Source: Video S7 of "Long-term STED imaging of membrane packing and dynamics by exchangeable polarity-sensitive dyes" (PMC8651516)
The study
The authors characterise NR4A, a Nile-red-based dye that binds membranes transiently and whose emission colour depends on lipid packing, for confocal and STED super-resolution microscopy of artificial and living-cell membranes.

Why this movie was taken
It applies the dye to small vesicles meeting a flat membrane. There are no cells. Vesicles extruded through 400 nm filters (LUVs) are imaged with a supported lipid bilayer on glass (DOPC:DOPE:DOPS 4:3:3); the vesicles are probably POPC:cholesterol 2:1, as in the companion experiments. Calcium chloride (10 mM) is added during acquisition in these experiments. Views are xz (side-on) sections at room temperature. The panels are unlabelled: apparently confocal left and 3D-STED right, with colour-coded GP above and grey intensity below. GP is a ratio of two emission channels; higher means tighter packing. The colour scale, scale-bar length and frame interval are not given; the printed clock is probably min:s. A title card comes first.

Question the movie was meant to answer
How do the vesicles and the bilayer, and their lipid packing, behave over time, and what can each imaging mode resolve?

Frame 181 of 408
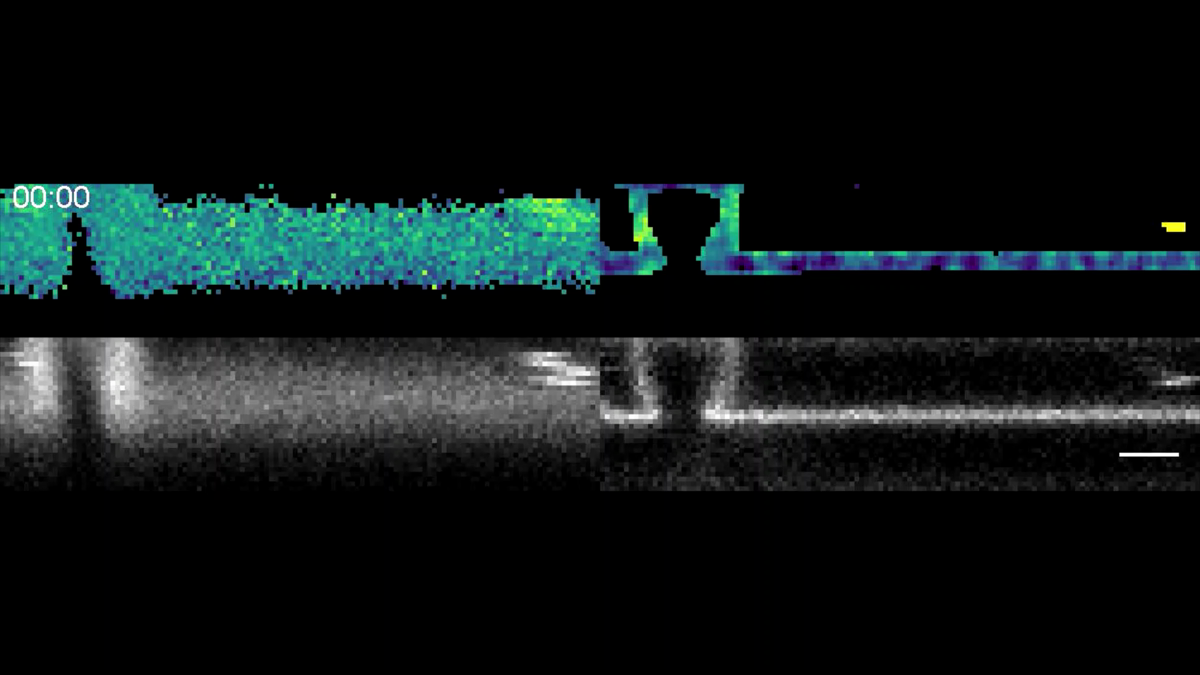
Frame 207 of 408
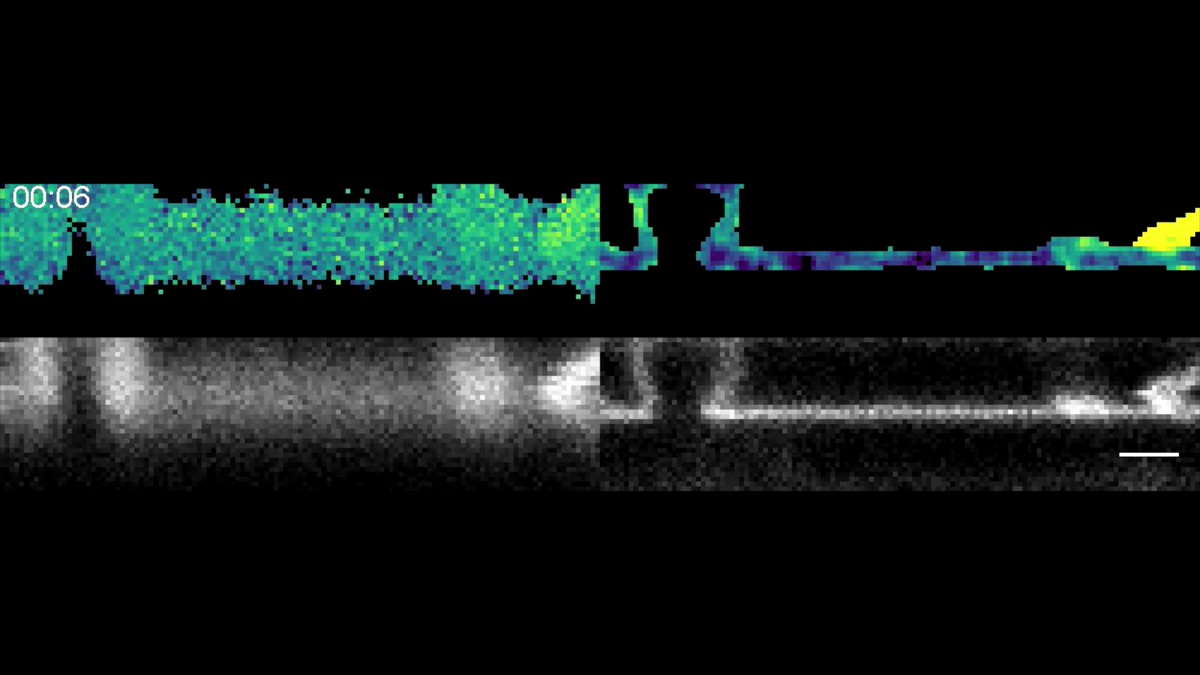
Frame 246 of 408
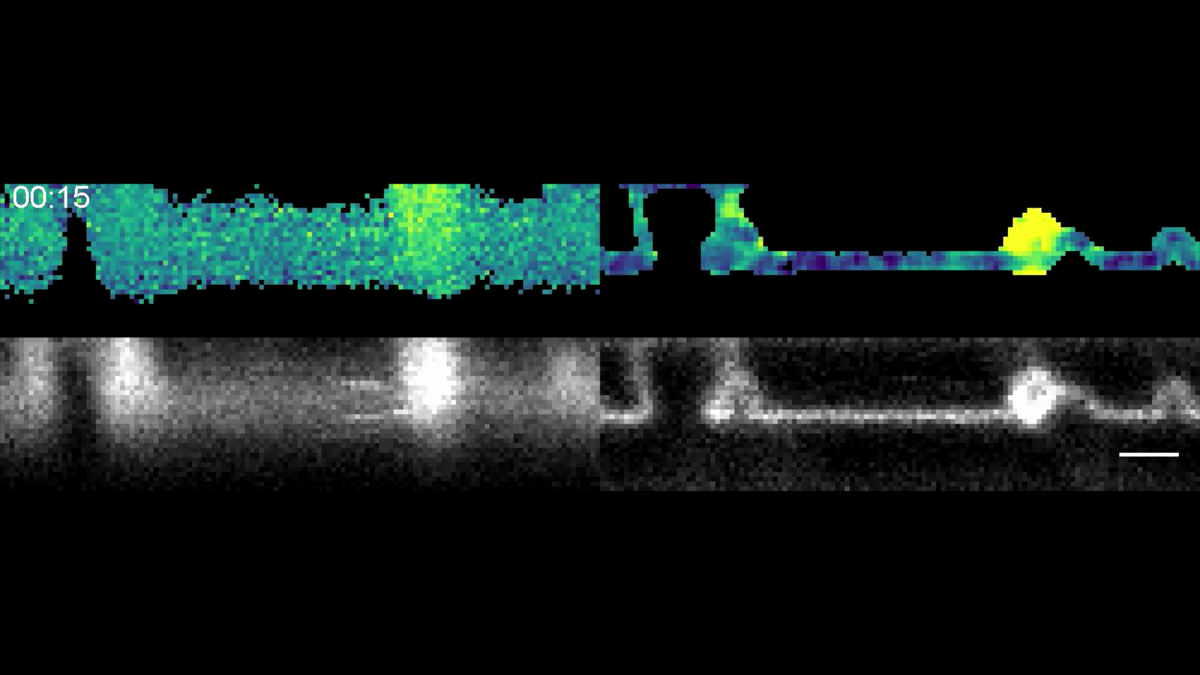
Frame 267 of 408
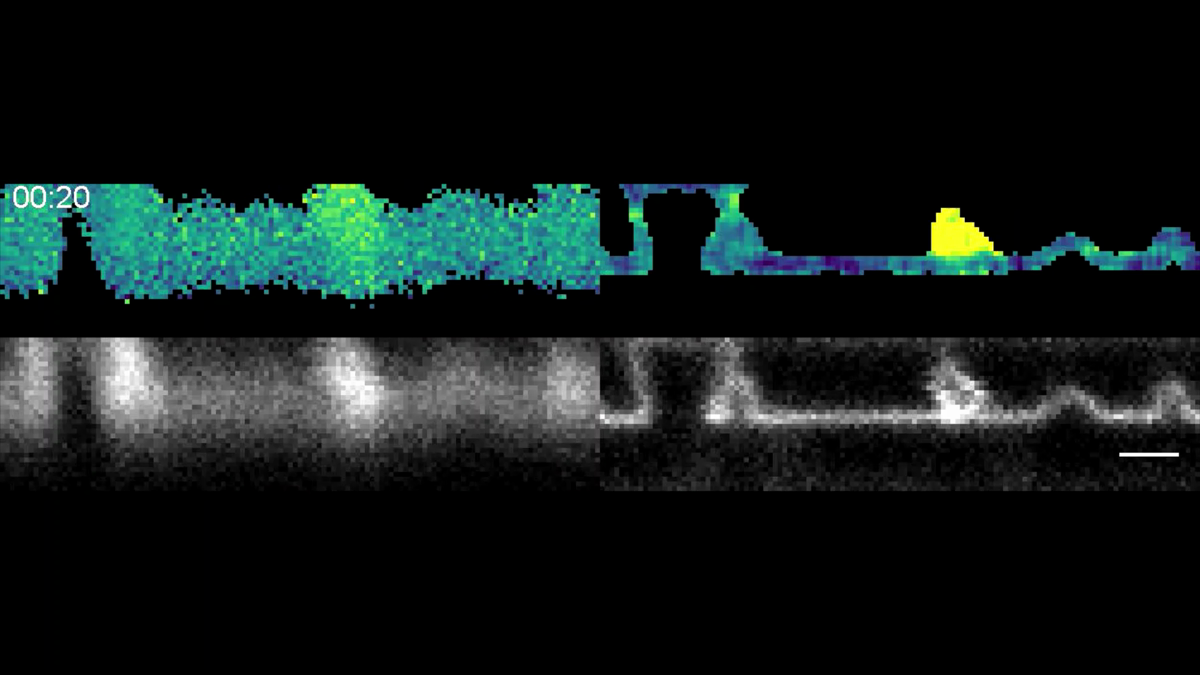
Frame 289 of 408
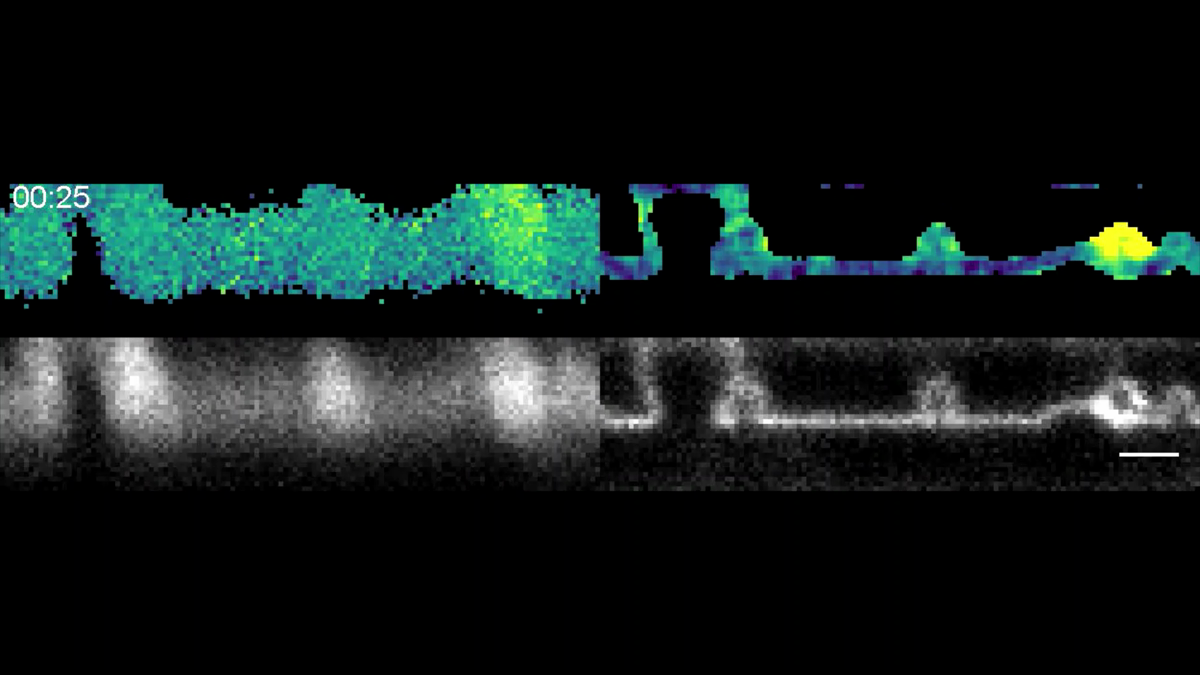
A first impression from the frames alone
GP follows membrane tilt within apparently continuous membrane for the whole movie. Seen: upright walls keep higher GP while the roof, where visible, and the flat bilayer stay low. The arch falls to flat-bilayer GP when it sags, and the right wall regains high GP once it is upright and clear of the small vesicle. Known: unhindered lipid diffusion should erase a micrometre-scale compositional difference in seconds. Inference: orientation-dependent excitation, emission or depletion could bias GP in xz STED, so vertical and horizontal membrane may not be directly comparable. Curvature or restricted exchange remain possible. The contrast is much weaker in confocal, although confocal blur would also weaken it.

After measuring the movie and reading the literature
Upright membranes may read falsely packed in 3D-STED
In one side-on super-resolution movie, upright membranes score as more tightly packed than the flat bilayer they seem to join at all 53 time points, more probably because of how the light and depletion laser meet tilted membrane than because the lipids differ, although this was not tested directly.

The deciding experiments, changing STED power or polarisation on a vesicle and bilayer of one composition, are not in these files. What follows separates what is seen from a cause that is inferred.

Seen: vesicles meet a flat bilayer, viewed from the side, with colour reporting lipid packing. In Movie 7 both walls of one compartment exceed the flat bilayer at 53/53 time points, by about 0.11 GP after integrating across each membrane. GP climbs with tilt and the gap survives brightness matching.

Three supporting details are weaker. The low-GP roof is mixed with haze that fills the top of the field and keeps its distance from the drifting bilayer; an earlier z-STED paper describes such shadows about 800 nm away. The arch follows time more than height, and the right wall shows no clean recovery.

Do the lipids differ? Probably not mainly. The gap lasts 52 s, and the paper's cholesterol calibration would predict about 0.09 GP in confocal; 0.02-0.03 is seen. An approximate blur model leaves 0.076-0.105, so most of the contrast appears only with the depletion laser on.

A mechanism is at hand. NR4A GP rises about 0.26 with STED power in one bilayer, because the redder channel is depleted more, and the 3D beam is strongest above and below focus. Within the one flat bilayer, GP is higher 80 nm off focus in 52/53 time points, and confocal shows no such dip. I infer that beam geometry is the main cause (about 50%), with excitation photoselection a smaller part.

Several measurements go against this. The off-focus rise is only about half the wall gap. In Movie 5 (confocal) dome sides exceed the top in 334/334 frames, but the flat bilayer nearly equals the sides. Late in Movie 6 (3D-STED) flanks exceed the bilayer in 13/13 time points, but the horizontal apex also does in 12/13, and tilt alone predicts little (rho about 0.2). Support, curvature or incomplete exchange may therefore contribute. The edge test could not be repeated in Movie 6.

The source paper warns of photoselection in z imaging and displays these walls in Fig. S5A without comment. It reads the vesicle plateau, 0.03-0.07, as total exchange, although it stays above the flat bilayer; some of that offset may be optical. What is new is the measured upright-flat gap and its focus dependence, in one sample. Until tested, GP in xz 3D-STED is safest compared between membranes of like orientation.

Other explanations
1. Photoselection (orientation-dependent excitation, possibly also depletion): about 20% as main cause, probable contributor of 0.02-0.05 GP. For: named by the paper as unsolved for z imaging; sign fits; Movie 5 sides above top. Against: confocal contrast is 3-5 times smaller than STED, and Movie 5 bilayer nearly equals walls. Polarisation-dependent depletion cannot be separated from the best reading here.
2. Composition or restricted exchange: about 20%. For: gap of 0.11 is about what 20% cholesterol gives in STED (Fig. S3A); domes come from cholesterol-rich vesicles; Movie 6 apex exceeds bilayer in 12/13; the wall structure's history is unseen; continuity is apparent only. Against: the same calibration implies about 0.09 GP in confocal, not 0.02-0.03; dye diffusion of 14-20 um2/s in bilayers (Fig. 3D) would even out a micrometre in well under a second if open; stable for 52 s.
3. Support or curvature: about 10%. For: Movie 6 apex. Against: Movie 7's free-standing arch falls to bilayer GP.
4. Intensity or background: unlikely; gap survives intensity matching and dim haze has low, not high, GP.
5. Photoblueing: gap present at the first time point; not otherwise tested.

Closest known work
Nearest: PMC8651516 (source; opened): photoselection warning and GP-versus-power curve; neither is connected to upright against flat membrane. PMC5607142 (passages opened): STED raises GP because the red channel is depleted more; warns of unequal depletion between channels; vesicles without a tilt test. PMC7231928 (passages opened): z-STED GP in cells, shadow images about 800 nm from a flat membrane, matching the haze; no tilt dependence in passages read. PMC11178856 (passages opened): Nile Red analogues in 2D STED; no tilt test seen. PMC11543600 (abstract only): photoconversion artefacts. Laurdan photoselection is established knowledge; its primary papers were not retrieved. Left as new: a measured upright-flat GP gap of about 0.11 in xz 3D-STED, in one sample, larger than in simultaneous confocal, with a focus-dependent GP within one flat bilayer.

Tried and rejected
Intensity or background as cause. Confocal blur as full reason for weak confocal contrast. Roof as independent flat control. Arch height as main driver. Universal tilt law. Edge test in Movie 6: unusable. Edge effect as a full account of the wall gap: too small. First decoding dropped dark pixels; redone.

